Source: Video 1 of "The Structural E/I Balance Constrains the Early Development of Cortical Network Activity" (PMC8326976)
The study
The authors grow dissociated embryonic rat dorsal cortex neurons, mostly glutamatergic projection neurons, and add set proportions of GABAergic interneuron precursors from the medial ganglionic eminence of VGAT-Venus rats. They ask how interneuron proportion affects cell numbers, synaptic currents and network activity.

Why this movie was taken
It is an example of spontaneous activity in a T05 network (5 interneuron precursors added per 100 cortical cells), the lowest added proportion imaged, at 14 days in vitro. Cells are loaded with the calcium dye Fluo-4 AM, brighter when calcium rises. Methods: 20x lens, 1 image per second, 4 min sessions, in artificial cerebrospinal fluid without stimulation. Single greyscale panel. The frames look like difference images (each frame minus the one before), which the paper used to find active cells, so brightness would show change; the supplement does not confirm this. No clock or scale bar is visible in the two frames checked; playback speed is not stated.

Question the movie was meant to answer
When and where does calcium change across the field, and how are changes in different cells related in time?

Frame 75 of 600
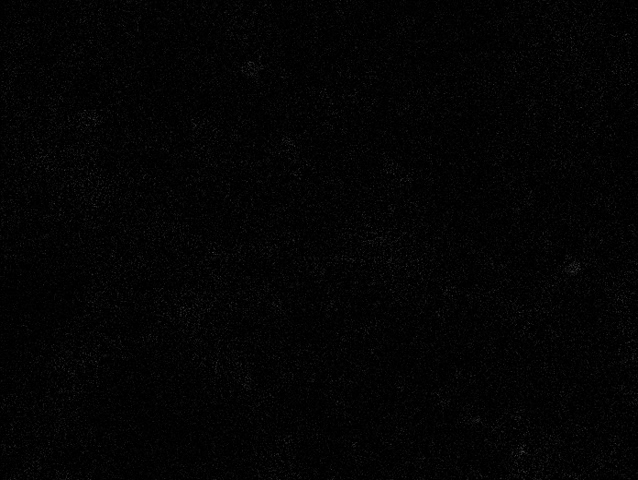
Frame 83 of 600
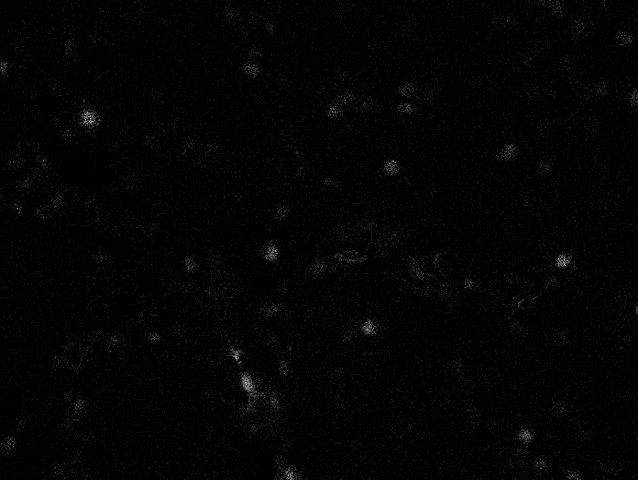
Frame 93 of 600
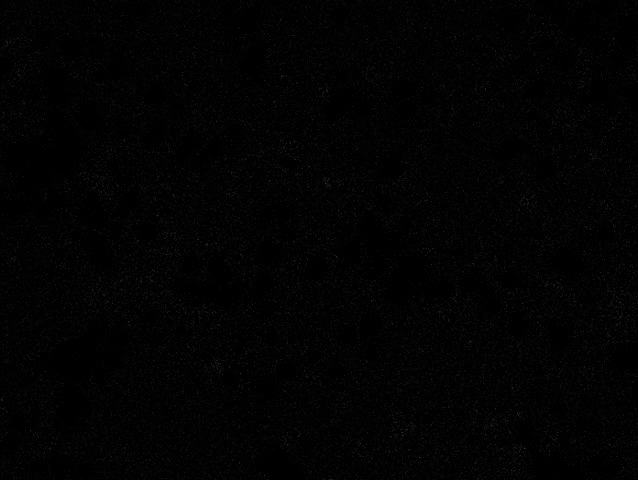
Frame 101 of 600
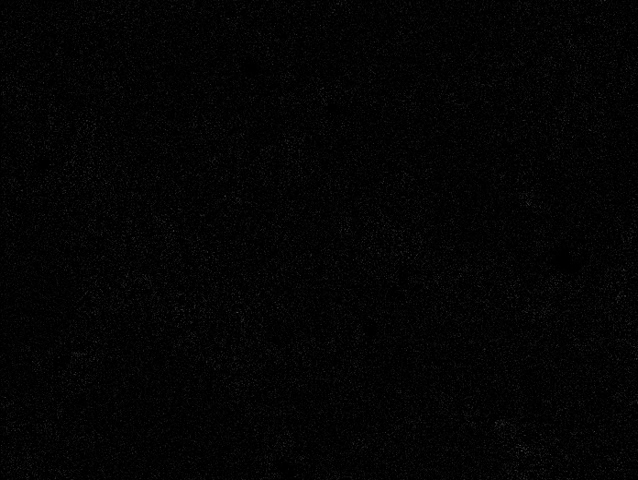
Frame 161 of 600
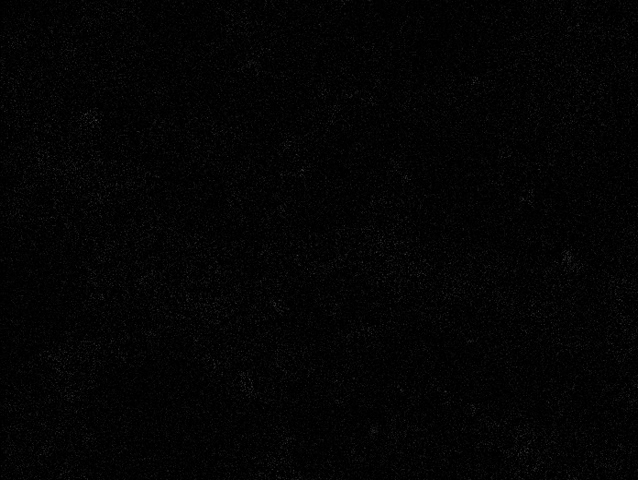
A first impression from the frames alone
The linked distant pair loses its extra synchrony while both cells keep firing. From the notes' counts, joint rises were about 22 images against 12 expected by chance before the fourth burst, and 10 against 10 after it, with similar single-cell rates. The loss of pairing coincides with the loss of bursts. Inference: shared synaptic drive weakened while intrinsic excitability persisted. The pair could thus report subthreshold network coupling. It is one pair, and joint events cluster in time, so a simple chance estimate may overstate the early excess.

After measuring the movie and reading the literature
Two distant neurons' shared activity varies over time
Two far-apart neurons in a culture dish often brightened in the same one-second image, more reliably in the first part of a four-minute recording than in the last, but the link had already been weak once before and did not vanish, so the change cannot be tied to the end of the network's bursts.

What cannot be run comes first. Whether pair coupling falls when bursting stops needs more pairs, more cessations and drugs. This movie gives one pair and one cessation, and none of the other five movies tests it.

In this 14-day, interneuron-poor network nearly every cell joins four bursts in 147 s, then none occurs for 93 s. Between bursts two somata 366 px apart keep producing small calcium rises. After reducing 600 frames to 240 images and removing bursts, their traces correlate at 0.58 before the fourth burst, beyond any of 4000 shifts preserving each cell's clustering. It is the only one of 36 active pairs to pass the limit, and drift or brightness does not make it.

Afterwards r is 0.19. The first reader's counts reproduce at one threshold (23 against 13 expected, then 11 against 11), and both cells are as often active as before. The drop holds for log, rank and raw traces at burst 4 (p=0.002, 0.0045, 0.028) and, barely, when the change may fall anywhere (p=0.039).

Several measurements go against a loss at the end of bursting. The second quiet segment was as uncoupled (0.21), and in raw traces lower (0.03), before coupling recovered to 0.75. Late synchrony is not absent: only 2 to 8 of 83 late shifts match it, and short late windows reach 0.50. The best change point is not the fourth burst, and the thresholded drop fails at two of four thresholds. A second pair's correlation fell by 0.33, near this pair's 0.41.

Large right-cell rises were shared in 15 of 18 early and 4 of 9 late cases (p=0.07), small ones hardly at all; but the same test run from the top cell is weak. So I do not claim that the large events carry the link.

In Video 6, a 28-day interneuron-rich network, 21 of 1225 active pairs over 60 px apart pass the shift limit, and all ten strongest pairs stay coupled in the second half. Distant links may therefore be common there, though small group events could contribute; decoupling was not seen.

Seen: one linked pair whose synchrony varies. Inferred: a fluctuating shared or direct input. Untested: synapse, gap junction, common driver. A network-wide drive is poorly supported. Functional links that depend on network state are already known in cultures, and the source paper, in the parts read, does not analyse such pairs.

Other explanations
1) Genuine partial decoupling tied to the end of bursting: about 0.2. For: 0.58 to 0.19 with event rates unchanged. Against: one cessation in one movie; segment 2 equally low; best cut not at burst 4; another pair, (392,165) and (97,116), also falls by 0.33 against 0.41 here.
2) Fewer large events late: about 0.1 as the main cause. For: right-cell events over 35 fell 11 to 3. Right events over 20 were joined by the top cell in 15 of 18 early and 4 of 9 late (p=0.07); right events of 8-20 in 6 of 14 and 7 of 19, near base rate. Against: with large events removed r still falls 0.41 to 0.14. The reverse test is weak: top over 15 joined 11/17 v 6/17 (p=0.17), top over 20 joined 7/9 v 4/7 (p=0.6). Cut-offs were chosen after seeing the data.
3) Network-wide subthreshold drive: about 0.05. Other cells lean slightly positive at early joint events (median Z 0.7; late -0.42), under about 1 grey unit against 23-45 in the pair; mean all-pair r 0.004 and 0.001.
4) Artefact of repeats, drift, focus or brightness: under 0.05. Drift up to 0.4 px, background SD 3.4 to 3.2.
5) Chance clustering explains the early excess: under 0.02.

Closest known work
PMC3426566 (opened in part) is nearest: calcium imaging of cultured cortical networks in which inferred functional links depend on bursting or non-bursting state, and same-frame interactions count. Same: pair links read from between-burst calcium. Differs: whole-network inference with inhibition blocked. Left as new: only that one pair's synchrony varied between quiet spells of one recording.
PMC5549760 (opened in part): sparse asynchronous spikes between bursts and communities of highly correlated neurons; differs in millisecond arrays and hippocampal cells.
PMC4337383 (opened in part): bursts destroy stimulus information in cultured networks; evoked activity, no spontaneous pair.
PMC6554329 (opened in part): burst initiation zones, very low activity between bursts.
PMC5511827 (search result only): gap junctions between cortical interneurons; a possible mechanism, not tested here.

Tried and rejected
Counting file frames (2.5 per image). Clustering as source of the early excess. Drift, noise and global brightness. Synchrony among 164 burst-responding sites: none. Large-event loss as sole cause. ROI size and exclusion length: no effect. Lead or lag: none at 1 s. Video 3 first scan missed bursts and counted repeats, discarded; its repaired scan kept one active cell, and Video 5's best pair (0.37) missed its limit (0.53). Video 4 correlations (20 of 300 pairs) are discarded: images repeat in pairs and bursts remain. My earlier leading reading, fewer shared large rises, is demoted because the reverse test is weak.

